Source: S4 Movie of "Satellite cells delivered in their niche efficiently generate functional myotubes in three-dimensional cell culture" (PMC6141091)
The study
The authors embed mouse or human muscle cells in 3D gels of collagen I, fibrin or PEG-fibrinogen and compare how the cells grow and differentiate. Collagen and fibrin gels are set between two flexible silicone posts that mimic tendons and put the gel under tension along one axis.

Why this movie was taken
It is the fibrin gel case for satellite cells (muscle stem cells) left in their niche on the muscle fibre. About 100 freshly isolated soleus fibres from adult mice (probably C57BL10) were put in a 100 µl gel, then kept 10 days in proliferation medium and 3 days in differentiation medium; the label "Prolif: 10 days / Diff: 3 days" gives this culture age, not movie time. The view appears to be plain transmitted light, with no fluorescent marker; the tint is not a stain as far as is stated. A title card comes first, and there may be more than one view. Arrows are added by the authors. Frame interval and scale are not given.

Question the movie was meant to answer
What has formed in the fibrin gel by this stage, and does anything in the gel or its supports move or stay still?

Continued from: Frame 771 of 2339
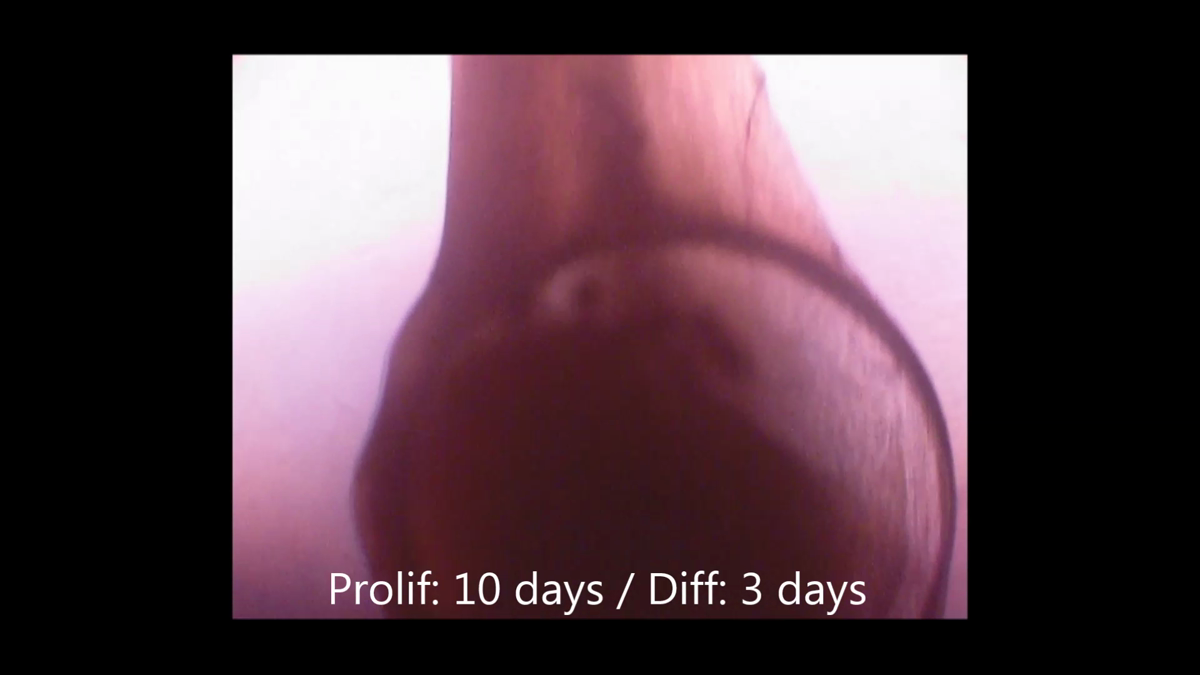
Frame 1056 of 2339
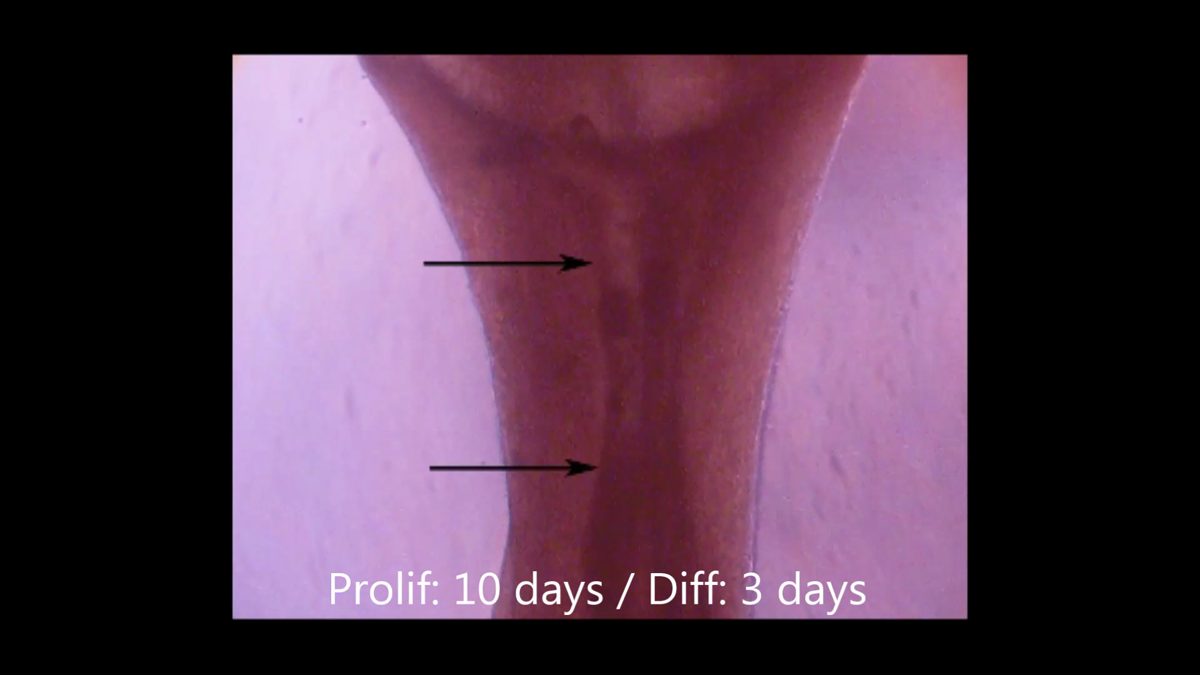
The muscle construct tugs on its anchorage. After the lurch the rim and bulb stay where they were put, with no spring-back, and the granular tissue inside the rim comes into focus, so that large shift was someone moving and refocusing the sample. From this new rest position the rim, pale spot and granular tissue then jerk along the band and return at least three times, as an elastic post would if myotubes in the band pulled and relaxed.

The sample is then slid along the band away from the rim. The kinked strand at the margin identifies the same region, and it too tugs along the axis two or three times.

The next dissolve shows an anchorage facing the other way, probably the opposite post, where a broad hold tapers smoothly into a waist. The two arrows mark a pale axial seam beside darker, thicker tissue, perhaps aligned bundles or a fold. The knob on the rim and this seam twitch together toward the waist and back about three times, while the tissue at the waist hardly moves. That gradient is hard to explain by a nudge: cells between the rim and the waist are shortening and pulling the presumed post inward.

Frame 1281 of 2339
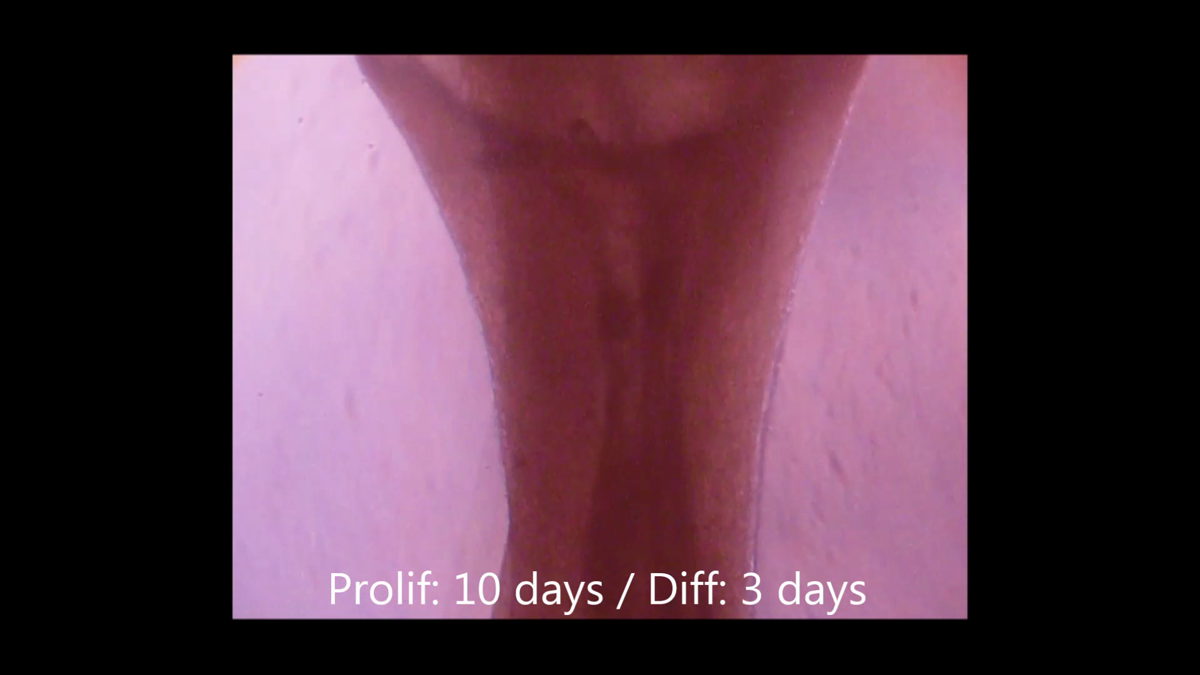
The anchored muscle twitches repeatedly and pulls on its support. The small knob on the rim and the pale seam move together toward the waist and return, about ten times in this view and at irregular intervals. From a nearly constant rest position each tug is quick and one-sided, the pattern expected when myotubes shorten briefly and the stretched post and matrix pull them back. The flared margin near the rim follows, and movement dies away toward the waist.

This layout suggests that the waist is where pulls from the two ends balance, while the anchored end, held by a flexible post, is free to give. The knob and seam lie apart along the axis yet move in step, so the cells are either activated together or transmit force through continuous fibrin. The irregular timing argues against a regular pacemaker and fits spontaneously active myotubes.

The overall outline is otherwise constant, so the twitches are superimposed on steady tension. At the very end the dark zone below the knob seems to broaden and the seam fades, but another view is already faintly overlaid, so this is not contraction. The overall tint drift is probably camera adjustment, not a change in medium pH.

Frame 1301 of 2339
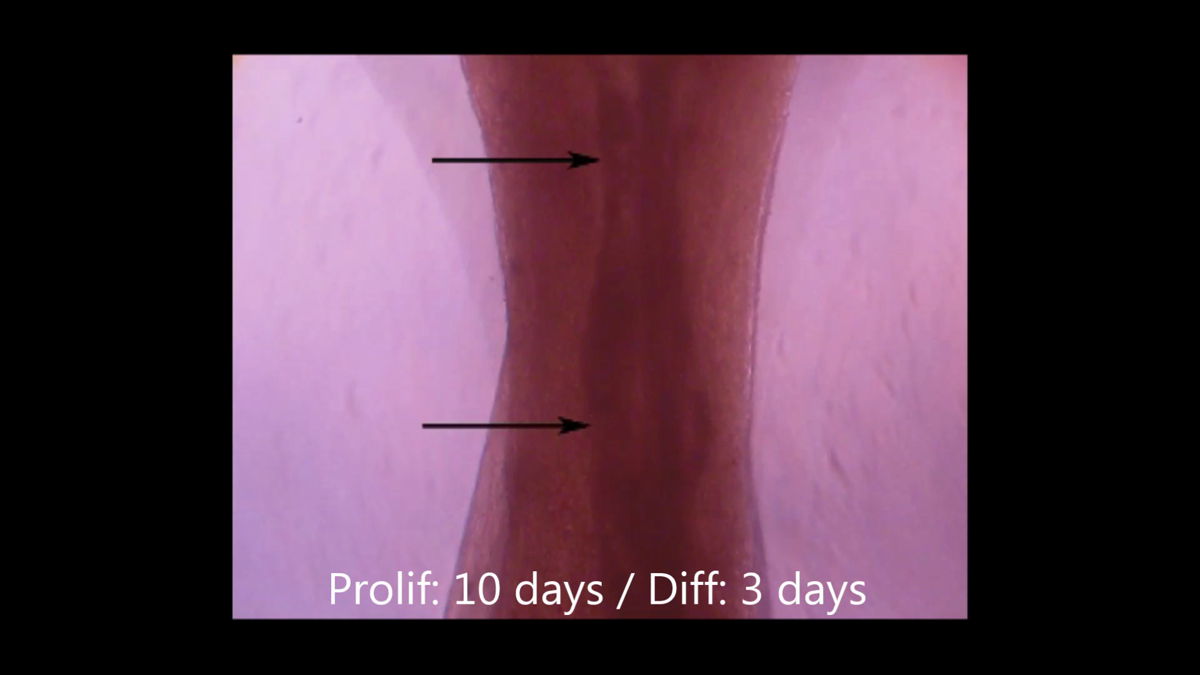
The muscle construct passes out of one view and into another, so contraction cannot be judged here: the band's apparent narrowing is a dissolve to a view farther along the same band. The kink in one free margin and the start of the dark core reappear displaced by about the same distance along the axis, while the rim fades without being pulled inward.

The tissue is now seen through its waist, widening again beyond it. This fits cells having compacted the fibrin sideways while both ends held its length. The dark core runs lengthwise through this narrow part, probably as thicker tissue where axially aligned fibres or myotubes could concentrate force, although a fold remains possible. The two new arrows point to separate sites along the core's border. If the waist is where pulls from the two ends balance, as the fading of the twitches toward it suggested, movement here should be small and should grow toward the anchorage once the overlap clears.

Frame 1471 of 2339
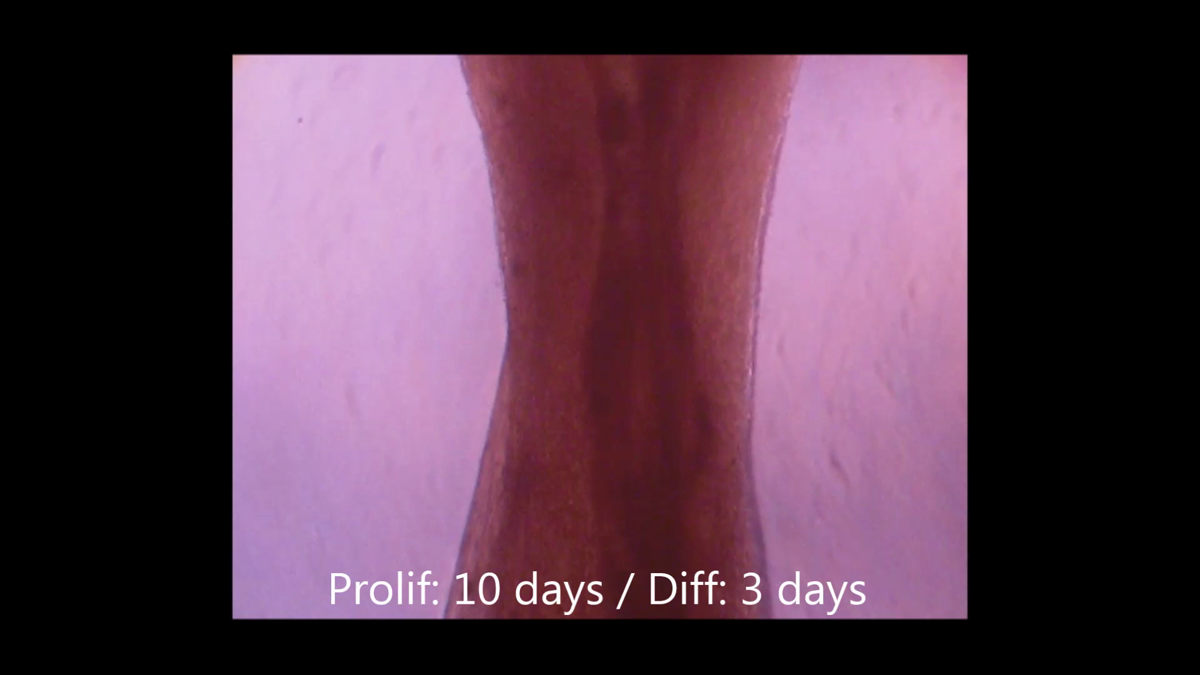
The muscle tissue is nearly still at its waist. At the end of this view nearer the rim, the tissue along the core and seam makes small tugs along the band, but they are weaker than those beside the anchorage and fade to almost nothing around the kink and below it. The outline, both free edges and the core's border hold position, and the arrows disappear partway through without any change in the tissue.

This is what I expected if the waist is a balance point: cells can shorten and develop force there, but they are pulled about equally from both sides, so the tissue is held almost isometric and most of the displacement appears at the flexible ends. Stillness at the arrowed sites is therefore not evidence that their cells are inactive. Small twitches deep in the thick core would also barely shift its outline.

The clear view shows the core separating toward one end into darker lengthwise strands with a paler seam between them, while fine streaks beside it follow the widening margin. This layout makes axially aligned bundles of fibres or myotubes somewhat more likely than a single fold, though folded, compacted fibrin could still look similar.

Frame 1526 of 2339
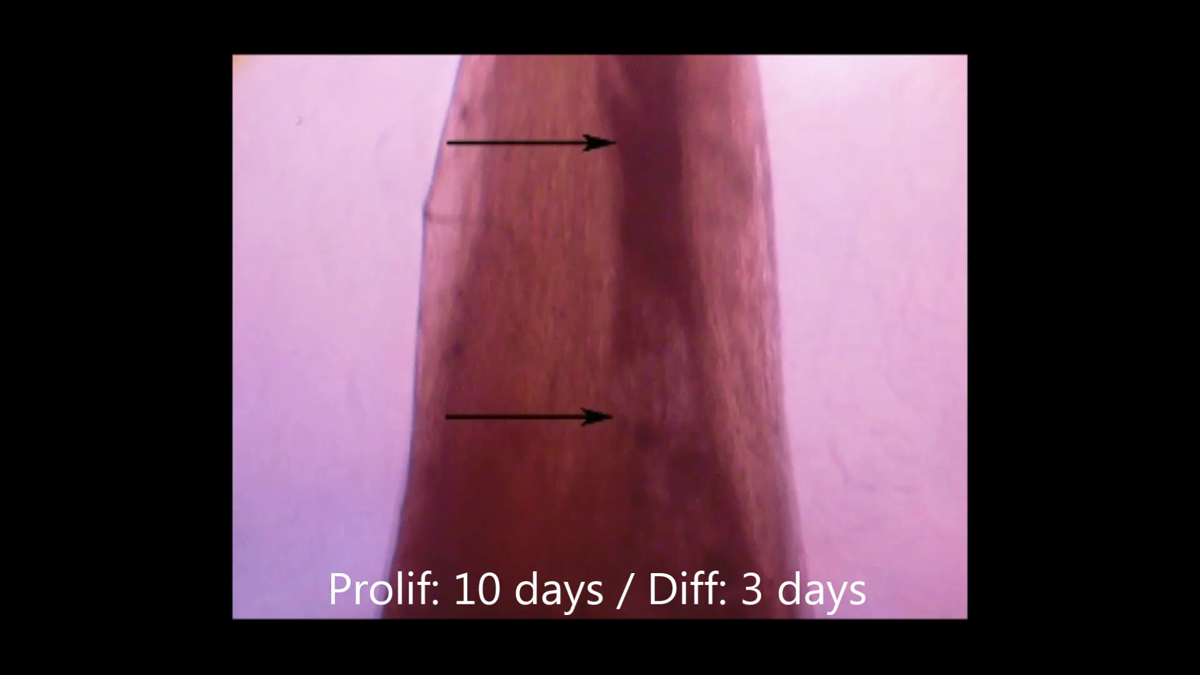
The muscle tissue holds still once this view clears, with the kink, fine transverse strand and core border fixed. By the end of the interval, the kink, core and clumps have all moved along the band by nearly the same distance, and the streaks are blurred. Muscle shortening locally at near-constant volume should thicken and draw landmarks together, but neither spacing nor width visibly changes, so a stage nudge is likeliest. A strong contraction elsewhere that bent a post could still tow this segment; only recoil and recurrence would support it.

The earlier change of shape is a dissolve to another part of the band, probably the notched region seen before, since the core again ends among pale streaks and clumps. Before the shift, fine axial streaks flank the core on both sides, and a thinner, paler layer lines the kinked margin. This fits aligned cells, perhaps myotubes, in compacted fibrin, with the thin margin probably mostly matrix. Fusion and twitching remain unproven.

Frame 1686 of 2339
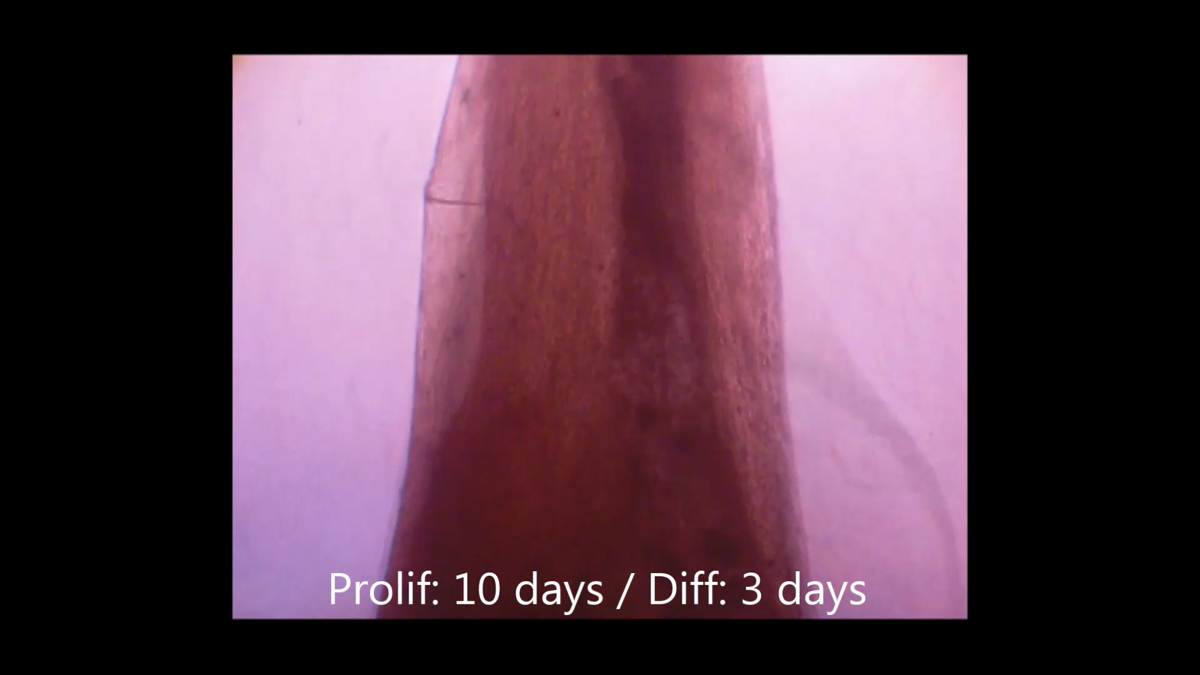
The muscle construct twitches again once the stage nudge ends. The kink, transverse strand and clumps first finish sliding the same way as before, by equal amounts, and stop there. Nothing returns, so the slide was handling and not a contraction with recoil.

From that rest position the streaked tissue on the side away from the kink jerks along the band, toward the narrow part, and comes back about seven times. The clumps at the end of the core follow by less, and the kinked margin hardly moves. The tugs are brief and one-sided, with longer quiet gaps early on, which fits myotubes shortening and relaxing against the elastic band and post. The strong difference between the two sides means the contractile cells are unevenly distributed, or that one side is better anchored. The pale, thin layer along the kinked margin, probably poor in cells, is the part that is not pulling.

The movement follows the axial streaks, which supports reading them as aligned contractile cells, although original fibres and new myotubes look alike here. The late pale margin and curved rim outside the band come from another dissolve, not thinning or new tissue.

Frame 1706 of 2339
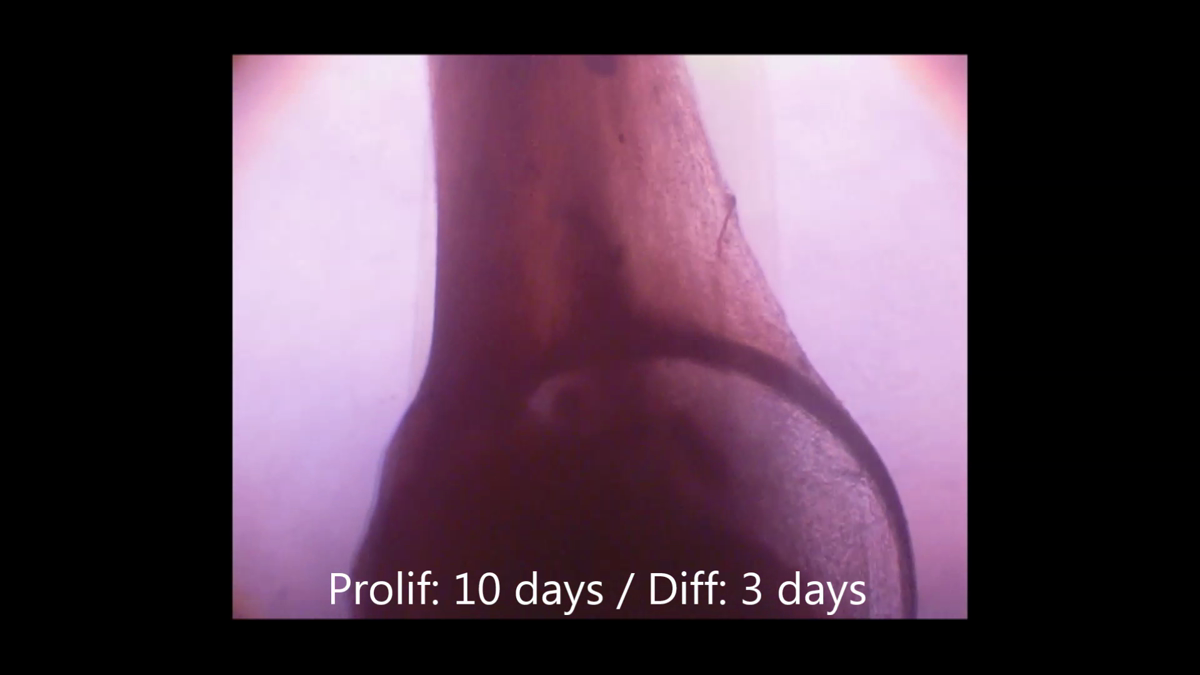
The muscle construct is shown at an anchorage again, with no contraction that can be judged during the overlap. The band's apparent flaring is a dissolve between two views, in which the rim and the small knob on the sloping margin strengthen in place without being pulled inward. The knob and its oblique strand suggest that this is the anchorage seen before the earlier lurch.

The band broadens asymmetrically as it meets the rim. Thick, dark tissue runs into one side, while a paler wedge of fine streaks follows the sloping margin on the other. Cells there are probably aligned along the local tension as it fans out around the support, and a spur of denser tissue reaching up from the rim could be where compacted fibrin and cells concentrate load, although a fold is possible.

This view can test whether the one-sided twitching seen farther along reaches the support: a transmitted twitch should draw the rim toward the band and let it spring back, repeatedly. The dissolve is too short to tell.

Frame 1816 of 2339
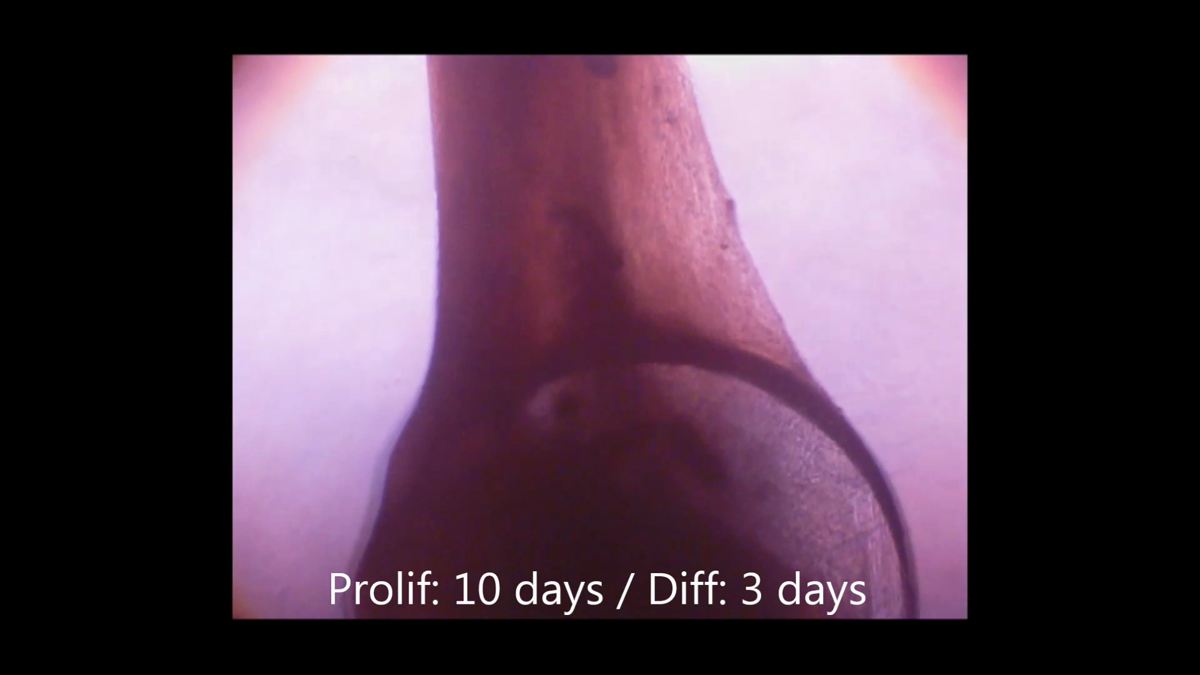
The anchored muscle tissue tugs repeatedly on its support. The rim, the spot inside it and the knob on the sloping margin move together along the band and back at least six to eight times, at irregular intervals, so the dark spot in the wedge does more than wobble. The movement is almost purely axial. Near the rim the whole bulb shifts nearly as one piece, so this view alone could not exclude vibration, but irregular axial jerks of this size match the graded twitches farther along the band. The likeliest reading is that myotubes in the band pull and the flexible post yields and recoils.

The wedge contains fine axial streaks that turn obliquely where its sloping margin meets the rim. That fits elongated cells, perhaps myotubes, following tension lines as they bend around the support. The wrinkled, paler material inside the rim might be gel or cells wrapped over the post.

The oblique strand below the knob outlasts the dissolve and then fades as small dark spots in the wedge sharpen. That is refocusing to another depth, so the strand belongs to this anchorage and the identification stands.

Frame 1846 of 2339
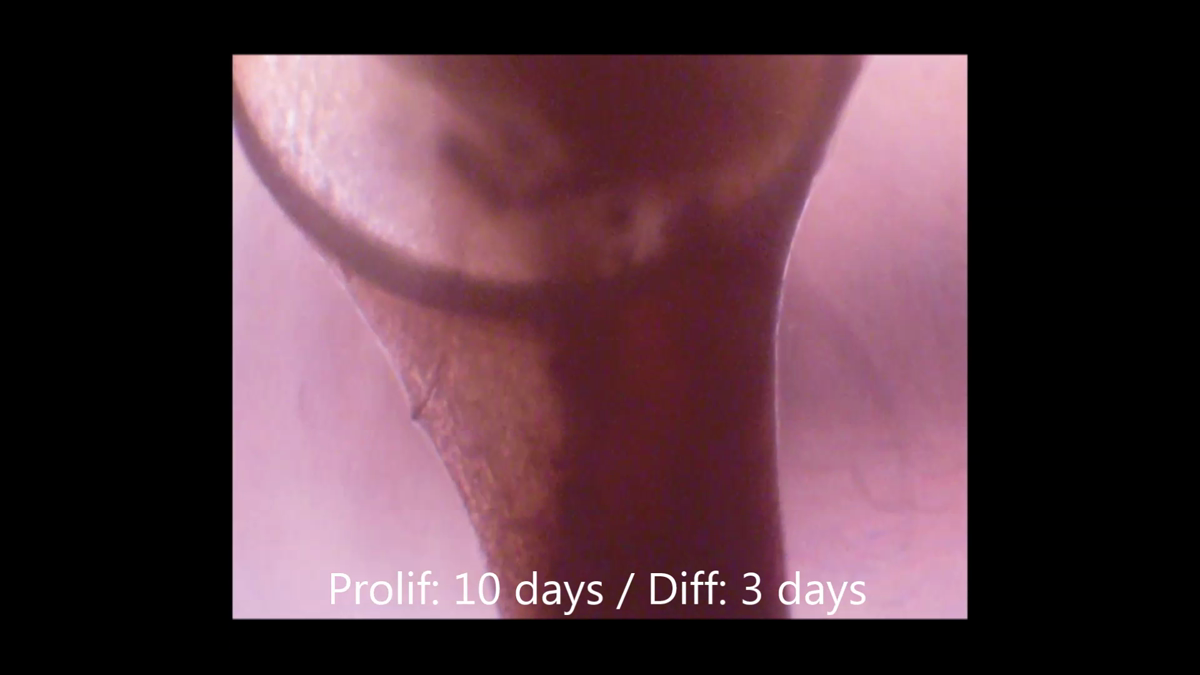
The muscle construct cannot be judged for contraction here: the band seems to widen and its rim to change sides only because another view dissolves in. As that view strengthens, its pucker and free margins keep their places apart from a slight wobble, which may or may not continue the tugging just seen.

This is probably the same anchorage with the dish turned halfway round. The pale spot with a dark centre, the dark blotch inside the rim, the paler wedge and the marginal knob all reappear in matching reversed positions. My earlier "opposite post" is therefore less secure, since the direction an anchorage faces does not identify it.

The knob now looks like a puckered notch, with a short strand running obliquely into the wedge. Cells pulling on the fibrin could gather the margin this way, though a simple fold could too. The thick, dark core continues past the rim into the narrowing band, consistent with tissue carrying sustained tension.

